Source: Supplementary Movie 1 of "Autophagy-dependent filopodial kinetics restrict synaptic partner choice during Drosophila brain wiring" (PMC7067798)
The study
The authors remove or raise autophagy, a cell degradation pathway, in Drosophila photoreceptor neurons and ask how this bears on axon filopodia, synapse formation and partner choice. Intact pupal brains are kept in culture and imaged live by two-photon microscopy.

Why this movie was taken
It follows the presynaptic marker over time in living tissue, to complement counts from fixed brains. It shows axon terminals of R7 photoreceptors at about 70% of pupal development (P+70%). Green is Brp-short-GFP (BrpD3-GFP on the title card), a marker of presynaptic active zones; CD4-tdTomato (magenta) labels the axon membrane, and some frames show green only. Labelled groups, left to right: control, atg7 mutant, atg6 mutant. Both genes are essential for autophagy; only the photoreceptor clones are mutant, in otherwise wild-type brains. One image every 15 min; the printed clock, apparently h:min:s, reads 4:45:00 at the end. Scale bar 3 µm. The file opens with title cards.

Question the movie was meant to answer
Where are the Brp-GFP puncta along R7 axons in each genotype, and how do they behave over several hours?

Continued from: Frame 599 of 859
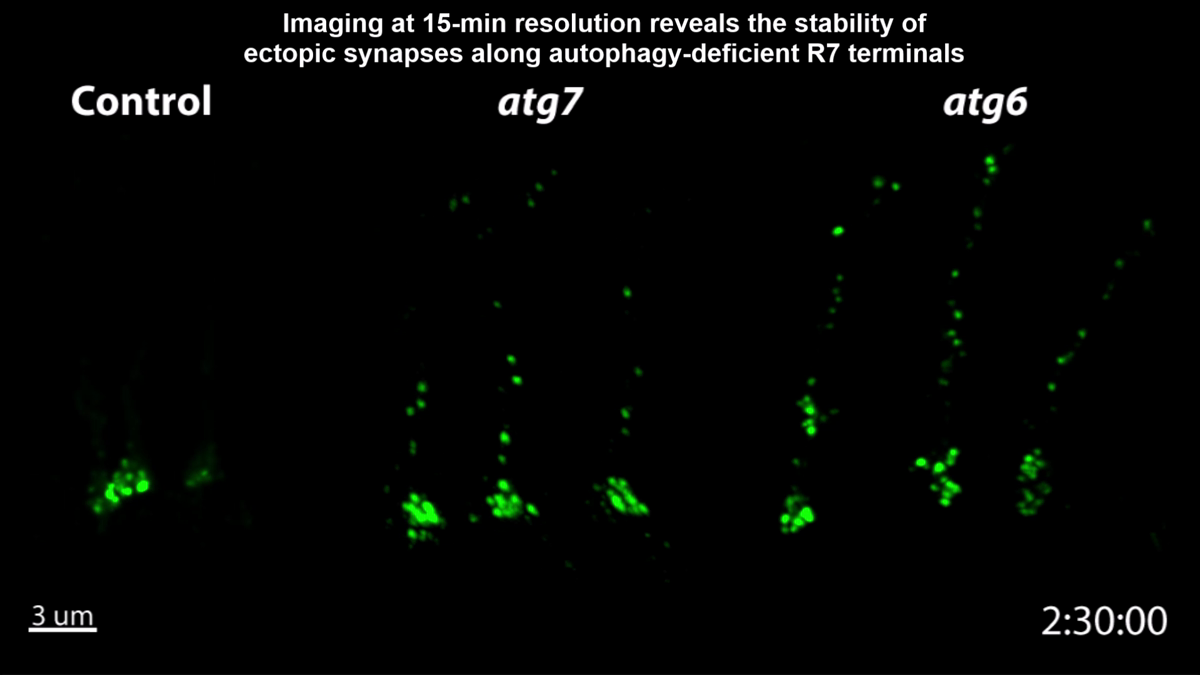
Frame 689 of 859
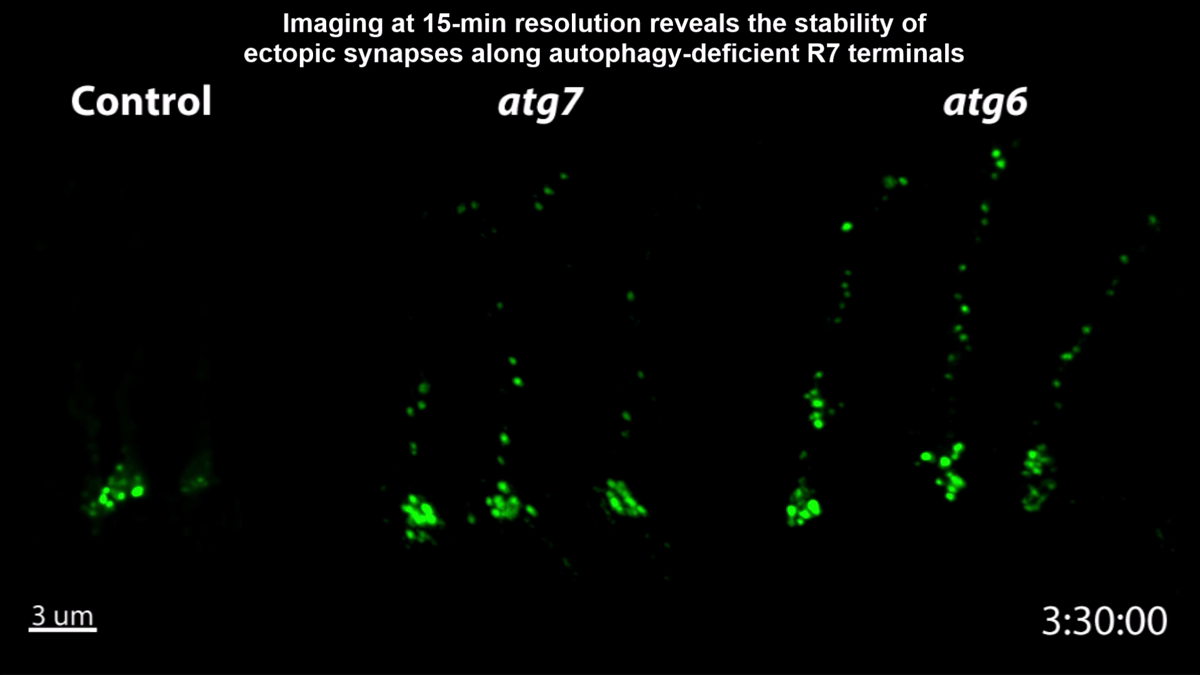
R7 axons lacking autophagy keep their ectopic active-zone scaffolds through another hour, so most sites have now lasted at least 3.5 hours. The cluster, the lone site and the fainter row between them on the first atg6 axon hold their order, as do the chain on its neighbour and the lower sites on the atg7 axons.

The weaker spots on the first atg6 shaft fade around 3:00, then return at the same positions by 3:15. Scaffolds are unlikely to have dissolved and rebuilt so exactly, so small focus shifts probably explain this. That weakens my earlier suggestion that the fading atg7 pair disassembled, although that pair has not clearly returned.

No shaft gains an obvious lasting site, and control shafts remain free of distinct puncta. The ectopic pattern was therefore largely laid down before imaging began. In other work, R7 synapses accumulate gradually over many hours of pupal life, so a quiet hour does not mean assembly has stopped.

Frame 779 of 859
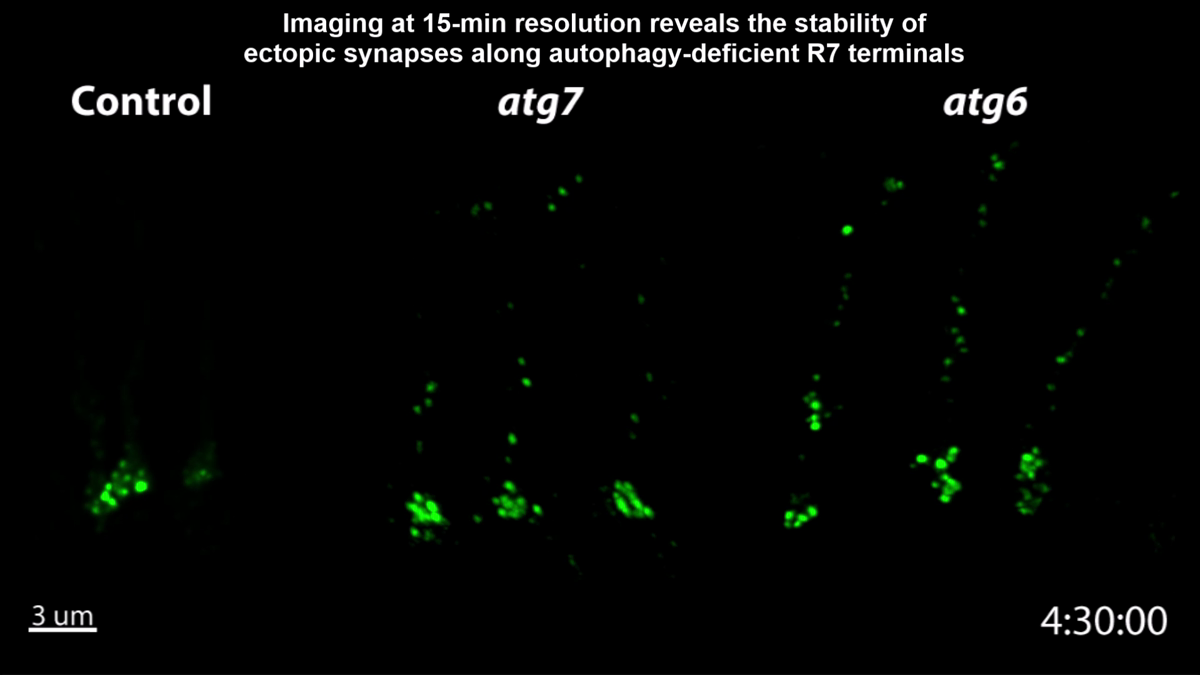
R7 axons lacking autophagy hold most of their ectopic active-zone scaffolds for another hour, bringing these sites to at least 4.5 hours. The lower atg7 sites keep their spacing, as do the shaft cluster and the lone site on the first atg6 axon. Many R7 filopodia last only minutes, but some last more than an hour (PMC4728134). These scaffolds may therefore have outlasted whatever seeded them; with the membrane not shown, mutant protrusions could equally still be present.

The upper part of the first atg6 terminal dims stepwise, leaving a few basal puncta, while the shaft cluster above it stays visible. That region also dimmed around 1:30 and then recovered, so tilt through the imaged depth is a likely cause. The mid-shaft spot that emerged on the second atg6 axon by 0:30 fades out after 4:00, with its faint neighbour, though brighter puncta below them remain; if real, that scaffold lasted about 3.5 hours. A spot appears at the top of the third atg6 axon at 4:15. On the second atg7 axon, puncta near the top brighten as the lower shaft sites dim, again as tilt would produce.

Brightness is thus a poor guide to how stable a site is; fixed position and order are better evidence. Control shafts still gain no distinct puncta.

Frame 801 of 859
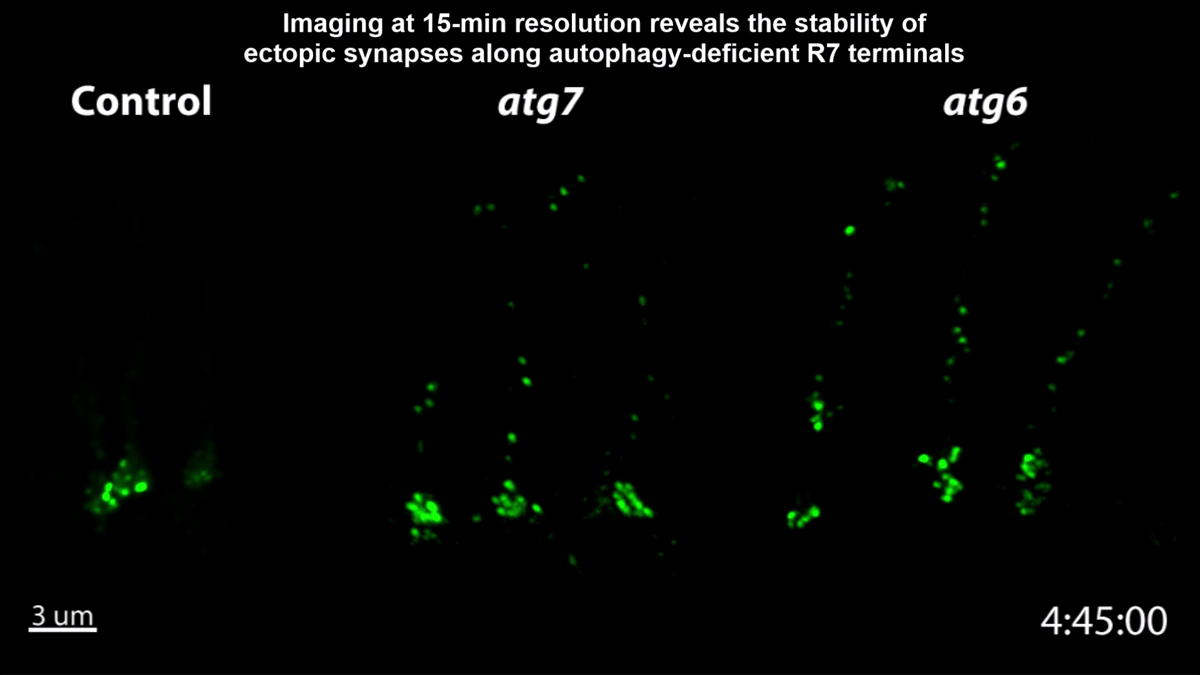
R7 axons lacking autophagy keep their ectopic active-zone scaffolds to the last time point, so most have lasted at least 4.75 hours, a minimum because they existed before imaging and outlast it. The roughly two dozen brightest shaft puncta of 0:00 can all still be found, and distances of 5 to 9 µm between shaft and lower sites have changed by no more than about 0.3 µm. The upper part of the first atg6 terminal dims further while its basal puncta remain. The spot that appeared at the top of the third atg6 axon persists for a third time point and brightens, so it may be a late site. Faint Brp specks also show up beside the third atg7 terminal, too late to know whether they last. Control axons still show no distinct shaft puncta.

Both mutants thus support autophagy restricting where scaffolds form, probably before they stabilise. Because controls have no shaft sites to compare, autophagy might instead remove very young ones; in other work its cargo in photoreceptor filopodia includes presynaptic seeding factors but not Brp (PMC10472837), which favours an early action. Brp alone cannot show whether these sites transmit, to which partners, or whether some are stable aggregates.

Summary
R7 photoreceptor axons assemble active zones in the medulla at about 70% of pupal development, and Brp-GFP puncta report where the presynaptic scaffold gathers. At 0:00, control axons keep distinct puncta in their terminals, below bare shafts, as adult R7 axons also concentrate Brp at their ends (PMC3873376). All six atg7 or atg6 mutant axons also carry puncta along their shafts, in varying numbers. Because only the photoreceptors are mutant, the misplacement probably starts in the R7 axon, and two genes acting at different steps of autophagy point to the pathway itself.

From 0:00 through 2:30 to 4:45, the brighter ectopic sites hold their order and spacing while drifting with their terminals, as expected of anchored scaffolds rather than moving cargo. Weak puncta brighten, dim, appear and fade, partly through focus or tilt. Control shafts show only faint diffuse signal. A likely model, from the authors' other work, is that autophagosomes form at filopodial tips and destabilise them, restricting partner choice (PMC10472837); without this, overly persistent protrusions could seed scaffolds at wrong levels. This movie does not show that step.

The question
Control R7 axons confine distinct Brp puncta to their terminals, whereas both mutants have them in terminals and along shafts (frame 321, 0:00). The roughly two dozen brightest shaft puncta all persist for at least 4.75 hours, and distances of 5 to 9 µm between shaft and lower sites change by about 0.3 µm at most (frames 599 and 801); weaker ones fluctuate, and a few fade or appear.

The movie answers clearly for these axons, but partly in general: it shows three axons per genotype, without counts. It cannot compare ectopic lifetimes with control shaft sites, which are absent, nor exclude very young sites lost between samples. Brp alone does not prove working synapses, name partners or rule out stable Brp aggregates, and hours of membrane behaviour are not shown.

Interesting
1. Ectopic Brp favours particular spots. In the second atg7 axon some sits at the base of a side bulge, and in the first it gathers in the lower swelling but hardly the upper (0:00). A local partner contact might seed each scaffold. Moderately sure of the pattern, unsure of the cause. Test: image membrane and Brp every minute, with candidate partners labelled.

2. Mutant terminals stay well loaded despite the extra shaft sites, so active zones may be added rather than diverted, and Brp supply may not be limiting. Low confidence, since display scaling may differ between groups and the brightest terminals are saturated. Test: count Brp puncta per whole axon and measure total endogenous Brp.

3. One mid-shaft site on the second atg6 axon emerges by 0:30, lasts until about 4:00 and disappears, while brighter puncta below it remain. Ectopic scaffolds may therefore still form and be lost without autophagy. Low confidence, as a fainter neighbour comes and goes with it, so that stretch may have tilted through the imaged depth. Test: deeper image stacks with a membrane reference and photoconvertible Brp.

